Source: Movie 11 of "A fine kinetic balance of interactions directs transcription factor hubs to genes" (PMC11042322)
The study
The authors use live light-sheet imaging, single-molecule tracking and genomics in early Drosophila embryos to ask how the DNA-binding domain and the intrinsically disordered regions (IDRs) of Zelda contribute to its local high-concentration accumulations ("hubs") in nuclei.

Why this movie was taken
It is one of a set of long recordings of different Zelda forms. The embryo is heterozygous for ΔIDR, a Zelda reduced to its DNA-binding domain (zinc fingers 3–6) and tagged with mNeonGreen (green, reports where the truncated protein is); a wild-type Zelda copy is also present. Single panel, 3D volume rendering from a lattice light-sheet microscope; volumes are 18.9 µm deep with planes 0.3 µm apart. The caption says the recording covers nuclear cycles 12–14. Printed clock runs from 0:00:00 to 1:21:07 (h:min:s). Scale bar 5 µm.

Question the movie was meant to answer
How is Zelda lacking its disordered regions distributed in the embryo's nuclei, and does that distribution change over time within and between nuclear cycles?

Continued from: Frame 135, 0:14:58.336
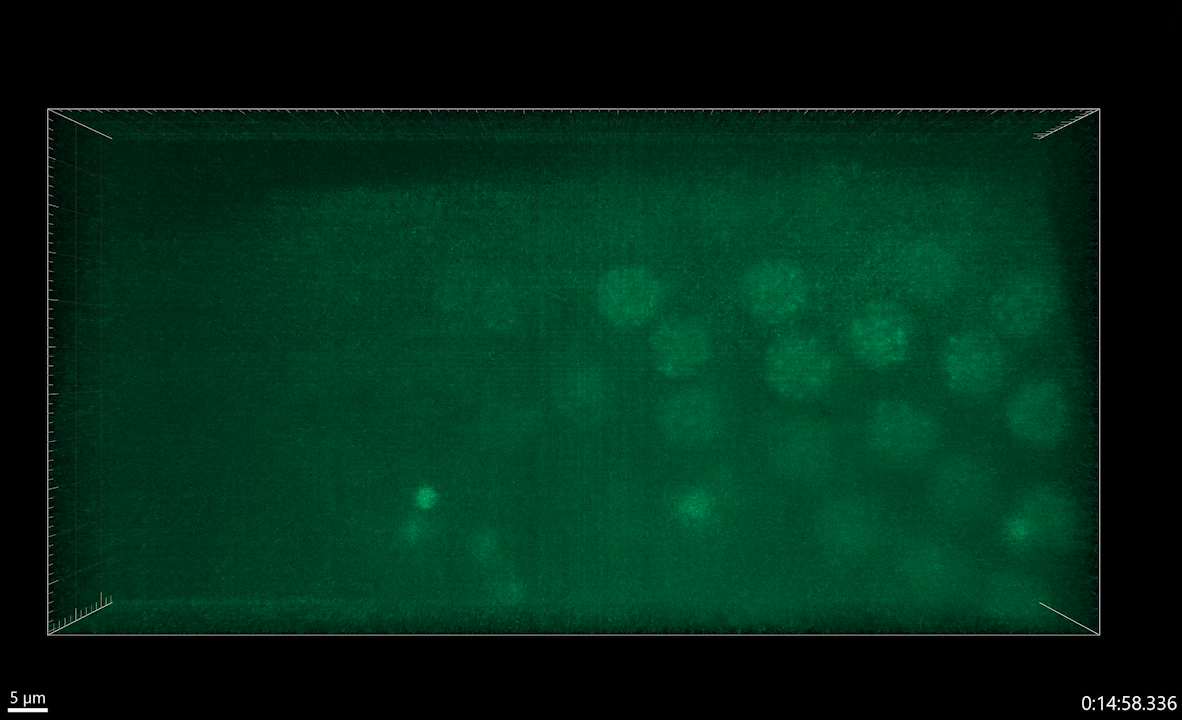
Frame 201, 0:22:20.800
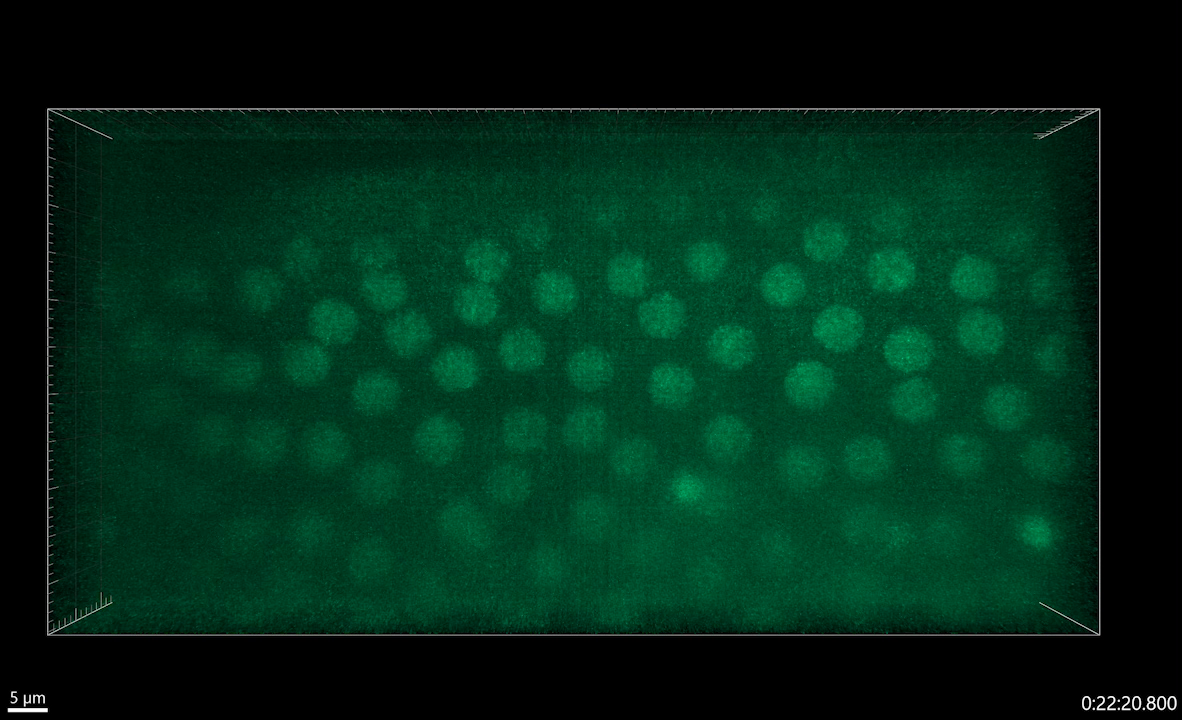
The embryo has completed another mitosis, and its daughter nuclei are pumping ΔIDR back in. The wave finished emptying the field by about 15:30, and no nucleus is visible through 18:46, with no chromosome-shaped signal. From about 19:15 to 19:53 faint discs appear, mostly at the end that emptied first, and the late end fills by 21:00. Re-entry therefore follows the order of loss, as expected if each nucleus runs its own timed mitosis behind the wave. Each lacks enrichment for roughly 5–6 minutes, slightly longer than last time.

The new nuclei swell from about 4.7 to 6 µm in the last 80 s, about a doubling in volume if spherical, yet they brighten. At the late-filling end the cytoplasm between them darkens slightly over the same period, which supports import from the shared pool. They are smaller and clearly more crowded than their predecessors, consistent with early cycle 13.

ΔIDR is grainy inside them, but the grain shows no discrete, lasting foci at this stage.

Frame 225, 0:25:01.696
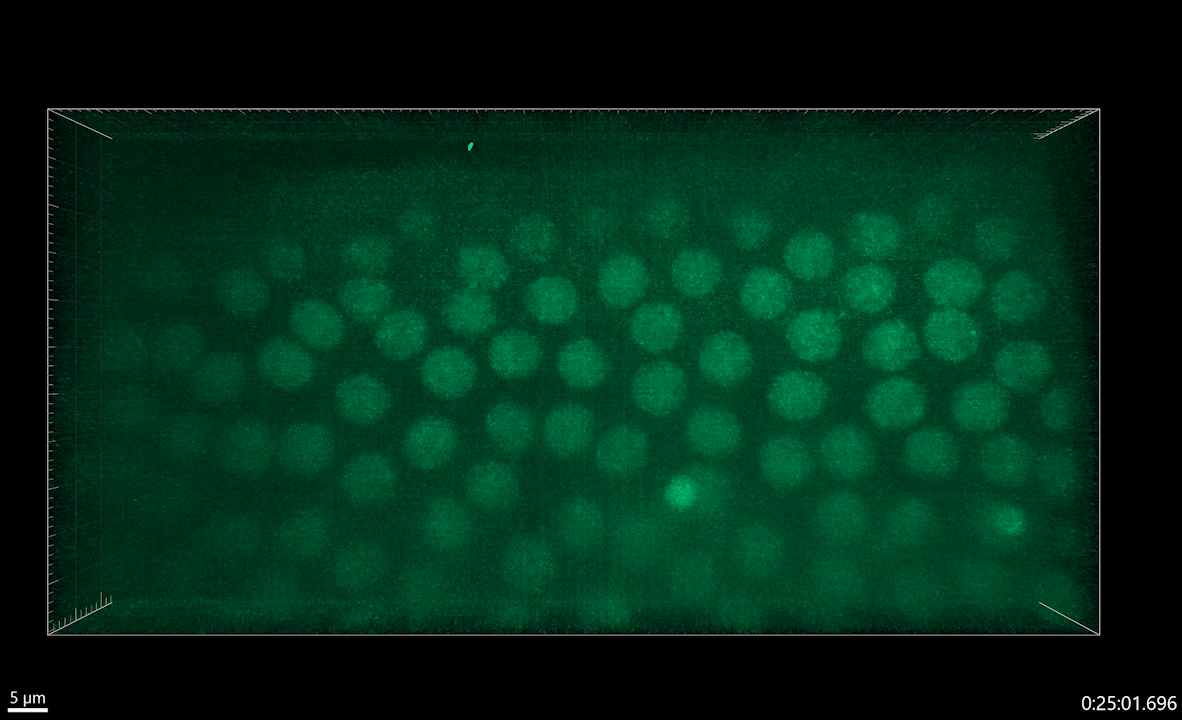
The nuclei are still expanding into interphase, and they continue to accumulate ΔIDR. Most widen from about 6 to 7 µm in 161 s, roughly a 1.5-fold gain in volume if spherical, while the signal inside holds or rises slightly. Each nucleus must therefore have gained protein, so import probably still exceeds export. The cytoplasm between nuclei now stays about as bright as before, so the shared pool is either large enough to supply them or no longer visibly drained. Dimmer nuclei at the margins also stand out better, through filling or a change in depth.

ΔIDR smooths into a finer, more even grain, as it did at this stage of the previous cycle. Bright specks flash within a few nuclei but rarely reappear in the same place 27 s later; they could be brief binding clusters or noise.

Nuclei near the late-filling end shift about 2.5–4 µm early on, while those at the opposite end move about 2 µm mainly later. One yolk granule follows its neighbours by about 3.5 µm, another by only about 1 µm. This staggered movement suggests flow of the cortical cytoplasm after mitosis, although some embryo movement remains possible.

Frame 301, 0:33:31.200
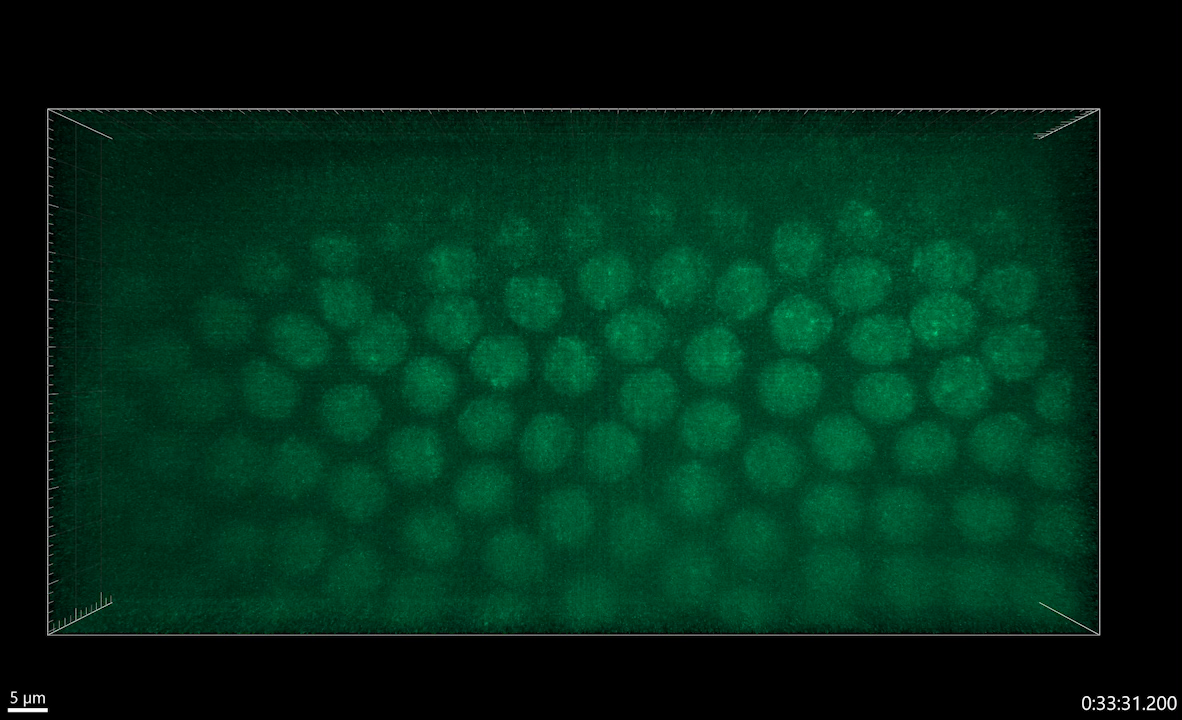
The embryo is in a longer interphase, and its nuclei are retaining ΔIDR while small foci of it become more visible. About 14 minutes after re-entry no mitotic wave has arrived, whereas nuclei in the previous cycle began losing protein after about 8–9 minutes. Nuclei lie about 8 µm apart, at roughly 12 per 1,000 µm², close to cycle 13 in the study's other recordings and about half their cycle 14 density. This is therefore most likely cycle 13, the last syncytial interphase. Nuclei widen only from about 7 to 7.5–8 µm over this interval, with roughly steady signal inside, so import and export are probably approaching balance.

ΔIDR becomes grainier: from about 27–29 minutes, specks appear in many nuclei, often several per nucleus, where early in this interphase there were about half as many. Roughly three in ten are found again at the same place in the nucleus 13 to 53 s later, about twice the chance level. Some are therefore probably real, short-lived accumulations on chromatin, although noise and uneven illumination also contribute. The study's side-by-side recording of cycle 13 shows distinct bright foci in ΔIDR nuclei, at least as contrasted as those of full-length Zelda, so binding through zinc fingers 3–6 appears compatible with hub formation. Wild-type Zelda in the same nuclei could be nucleating them. They are clearest on one side and scarce in the softer, probably deeper nuclei.

The yolk granules fade by about 29 minutes while neighbouring nuclei remain, suggesting that yolk sinks or the imaged depth shifts.

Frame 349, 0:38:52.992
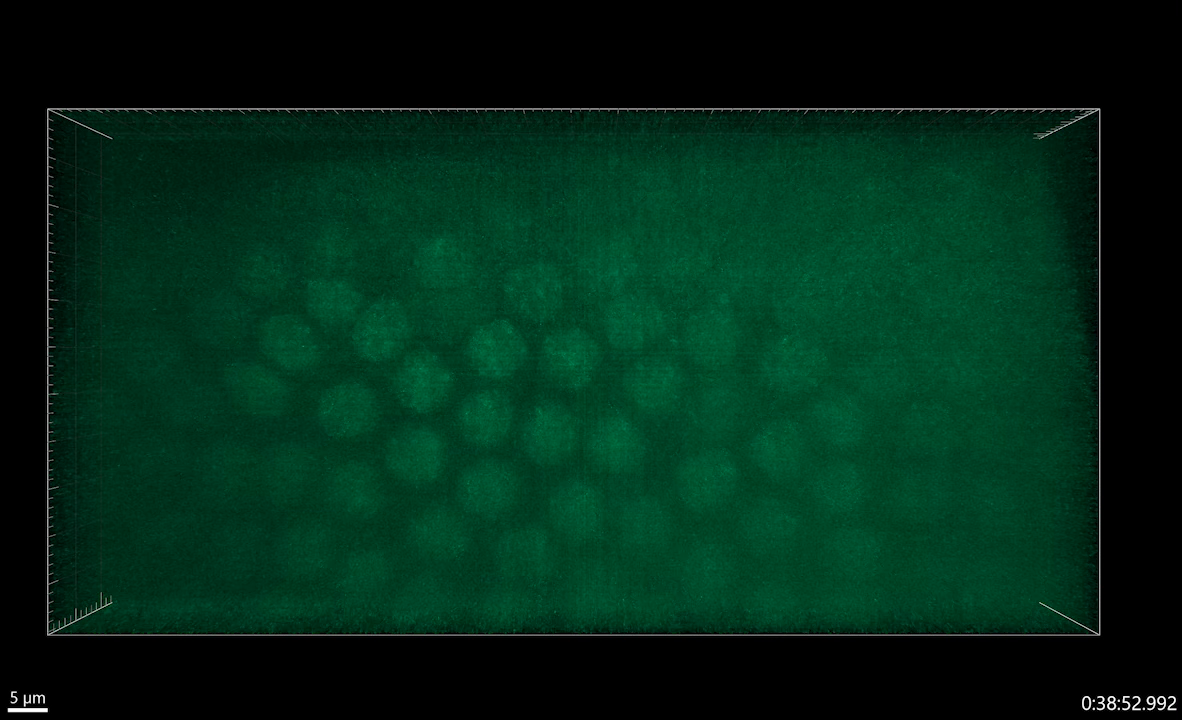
The embryo is entering another mitosis, and a new wave is releasing ΔIDR from its nuclei. Nuclei stay filled through 37:59. By 38:53 those at one end have vanished, mid-field nuclei are fading and nuclei toward the opposite end still hold protein. The emptied cytoplasm brightens, favouring envelope opening over sinking or bleaching.

This wave crosses the field in the opposite direction to the previous two, obliquely and at roughly 1.2–1.3 µm/s, much like the last. Mitotic waves usually start from the two embryo poles (PMC8641897), so this region was probably reached first by a wave from the other side this time. The roughly 24 minutes since the last wave, against nearly 14 before, fits the lengthening of cycle 13 by checkpoint slowing of Cdk1 activation. This division should lead into cycle 14.

Before release, specks recur in many nuclei, one nucleus showing several repeatedly. Many change position and brightness over 54 s, but a minority stay in place, more than chance would give. ΔIDR therefore probably clusters briefly late in interphase, though noise contributes. By 37:59 nuclei look coarsely mottled, probably from prophase condensation. No chromosome-shaped signal stays behind.

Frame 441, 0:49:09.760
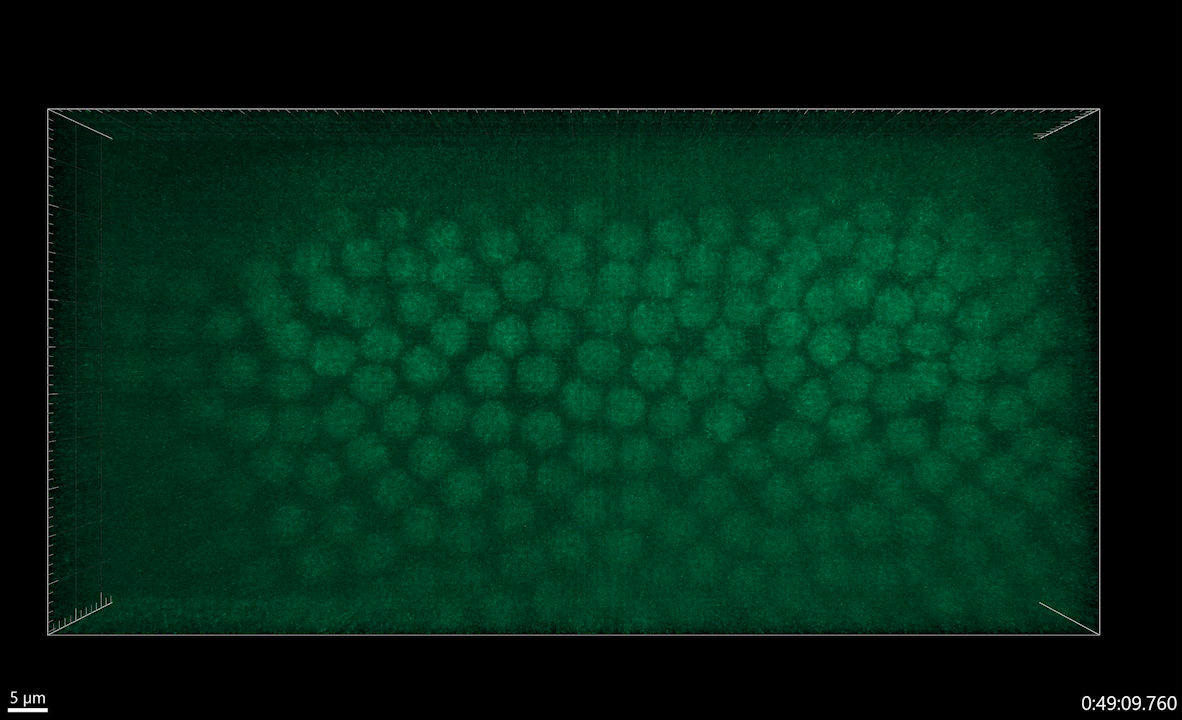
The embryo has completed the division into cycle 14, and its new, crowded nuclei are refilling with ΔIDR. No nucleus is visible from about 39:50 through 44:01. Small discs appear first at the end that emptied first, by about 44:40, and across the field by about 45:10. Each nucleus therefore lacked enrichment for about 6 minutes, a little longer than in the previous mitosis, and re-entry again follows the order of loss, as if each nucleus runs its own timed mitosis. No chromosome-shaped signal appears in the mitotic frames.

The nuclei swell from roughly 3.3 µm to 4.5 µm by 47:22 and 5.3 µm now, about a fourfold gain in volume if spherical. They brighten first and then hold their signal as they grow, so import probably outpaces dilution. The cytoplasm dips only slightly during the first two minutes of refilling and then recovers.

Nuclear density is now close to 30 per 1,000 µm², more than twice that of the previous interphase, and the nuclei are smaller than at earlier re-entries, both as expected for cycle 14. A few nuclei show a bright speck when they first refill, but the grain then becomes finer and more even. These specks could be compact chromatin, brief binding clusters or noise; no stable hub is evident.

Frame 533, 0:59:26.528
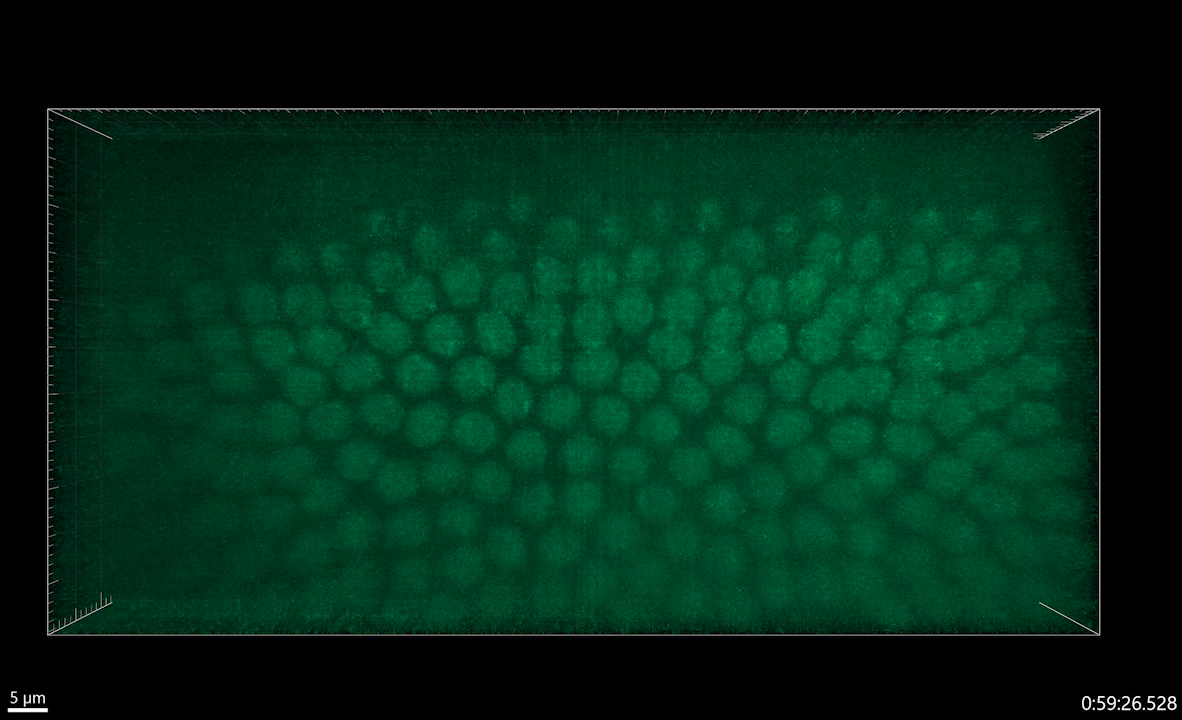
The embryo is in cycle 14 interphase, and its nuclei have moved from rapid refilling to holding ΔIDR near a steady level. They widen only slightly, from about 5.3 to 5.5–6 µm, most of it in the first few minutes, and the signal inside changes little. Import and export are therefore probably near balance. The nuclei level off well below the 7.5–8 µm of the previous interphase, as expected when more nuclei share the same cytoplasm. About 14 to 15 minutes after re-entry no wave has arrived; the last interphase held about 19 minutes, so the staging still rests mainly on nuclear density.

Nuclei away from the middle of the field are becoming oval, their length-to-width ratio rising from about 1.2 to 1.4 with the long axis mostly pointing outward, while central nuclei stay nearly round. Nuclei lengthening along the apical–basal axis would look like this in a perspective view, end-on in the middle and oblique toward the edges. Such lengthening is known during cellularization, but cortical curvature, crowding or axial blur could contribute, and no membrane is labelled.

ΔIDR stays finely grained. Specks come and go in a few nuclei, and none clearly persists as a hub. Nuclei along one margin shrink to small, dim discs while those elsewhere stay filled, so the embryo is probably shifting relative to the imaged volume.

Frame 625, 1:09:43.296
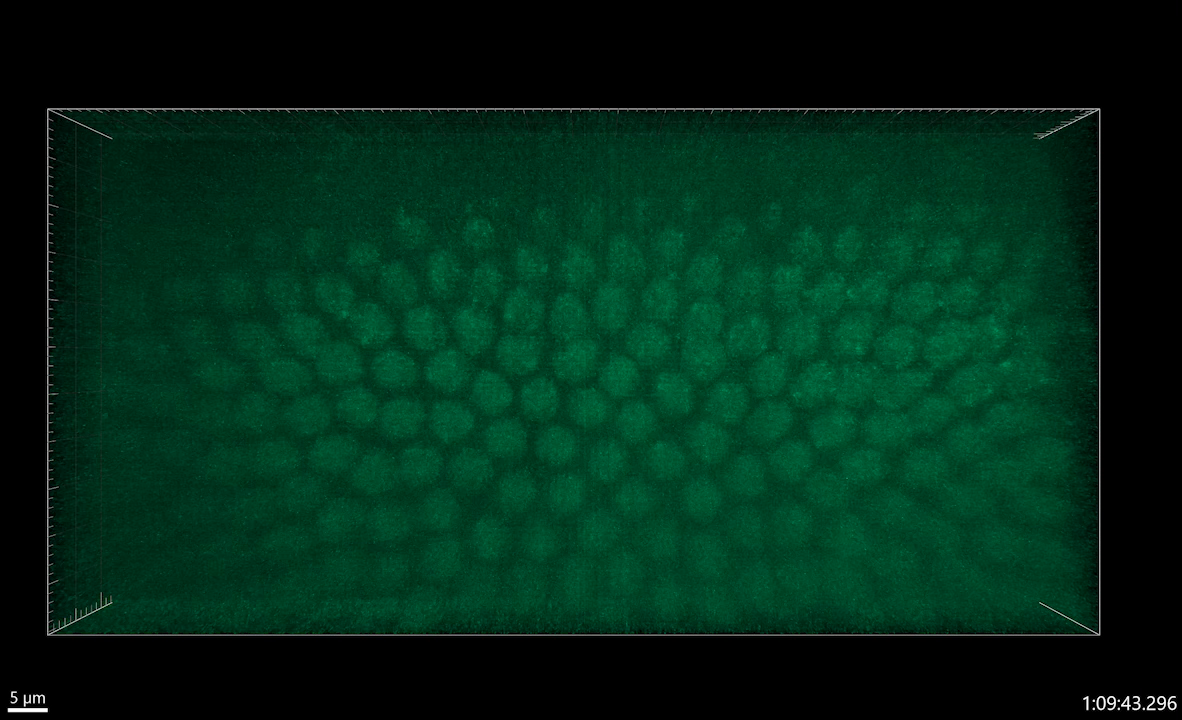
The embryo is holding in a long interphase, and its nuclei keep ΔIDR at a near-steady level with no sign of release. About 25 minutes after re-entry no mitotic wave has arrived, against roughly 19 minutes in the previous interphase, so timing now also supports cycle 14. Nuclei stay about 5.5 µm across, suggesting import and export remain balanced. Signal weakens slightly; bleaching, a shift in depth or protein turnover could each explain that.

Nuclei drift together by about 3 µm and keep the same neighbours. That uniform movement fits a coherent cortical layer or whole-embryo motion. The outward stretching of peripheral nuclei is at least as strong as before, with a length-to-width ratio near 1.45, while central nuclei have changed little. This strengthens the case for apical–basal elongation, though cellularization itself cannot be confirmed without a membrane marker.

ΔIDR stays finely grained in most nuclei. One bright speck recurs at the border of two nuclei over nearly seven minutes, roughly following their drift, but it is not clear in every sample. It could be a recurring cluster or a granule outside the nuclei, so it is not good evidence for a stable hub.

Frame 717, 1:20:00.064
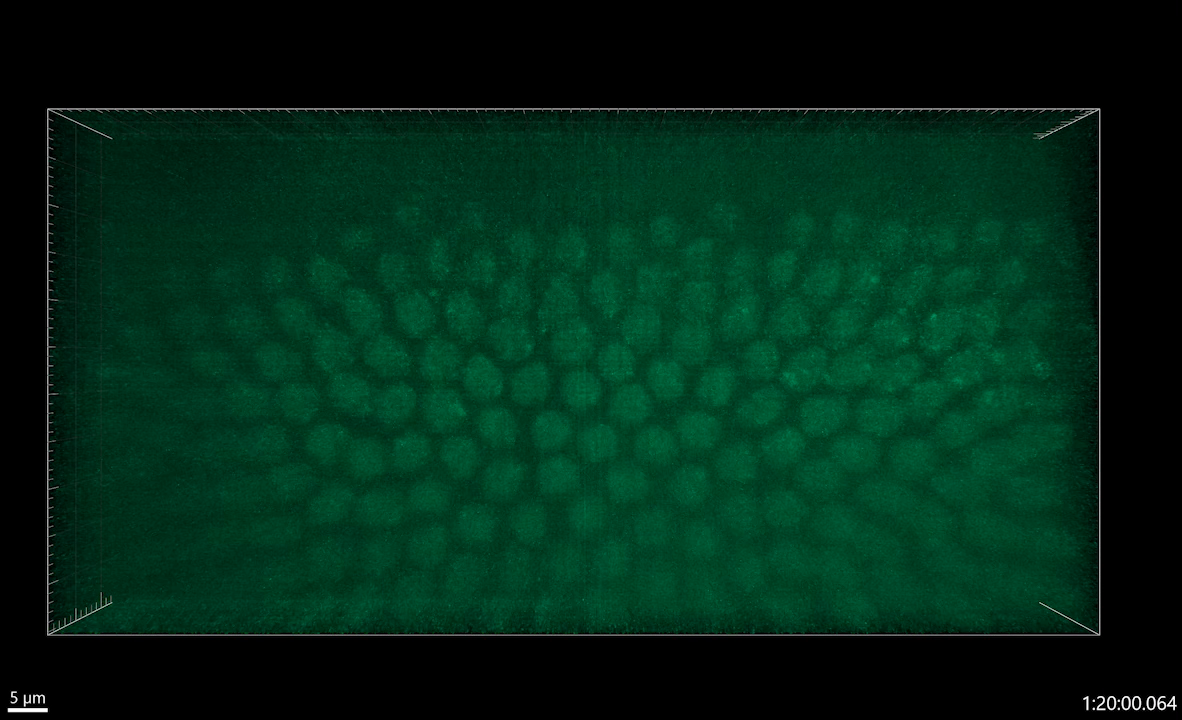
The embryo remains in its longest interphase, and its nuclei keep ΔIDR enriched about 35 minutes after re-entry, nearly twice the previous interphase. With no mitotic wave, this further supports cycle 14. Nuclei stay near 5–5.5 µm across, so nuclear retention is sustained even if the signal dims slightly through bleaching, turnover or depth. They keep their neighbours and drift only about 1–2 µm in the last seven minutes. In other work, nuclei now elongate and move basally (PMC1794437) while membranes enclose them. Here peripheral nuclei still look stretched outward and central ones rounder, the pattern such elongation would give in this perspective.

ΔIDR stays finely grained in most nuclei. Isolated specks come and go, while those toward one end recur inside and between nuclei; some may be granules or reflect shallower, clearer nuclei there.

Across the recording, zinc fingers 3–6 support repeated nuclear enrichment and release. Foci were clearest late in the previous interphase, and no clearly lasting hub was seen. This does not show that hubs need the disordered regions: full-length Zelda's hubs are also short-lived, and ΔIDR forms distinct foci in the study's closer view of cycle 13 nuclei.

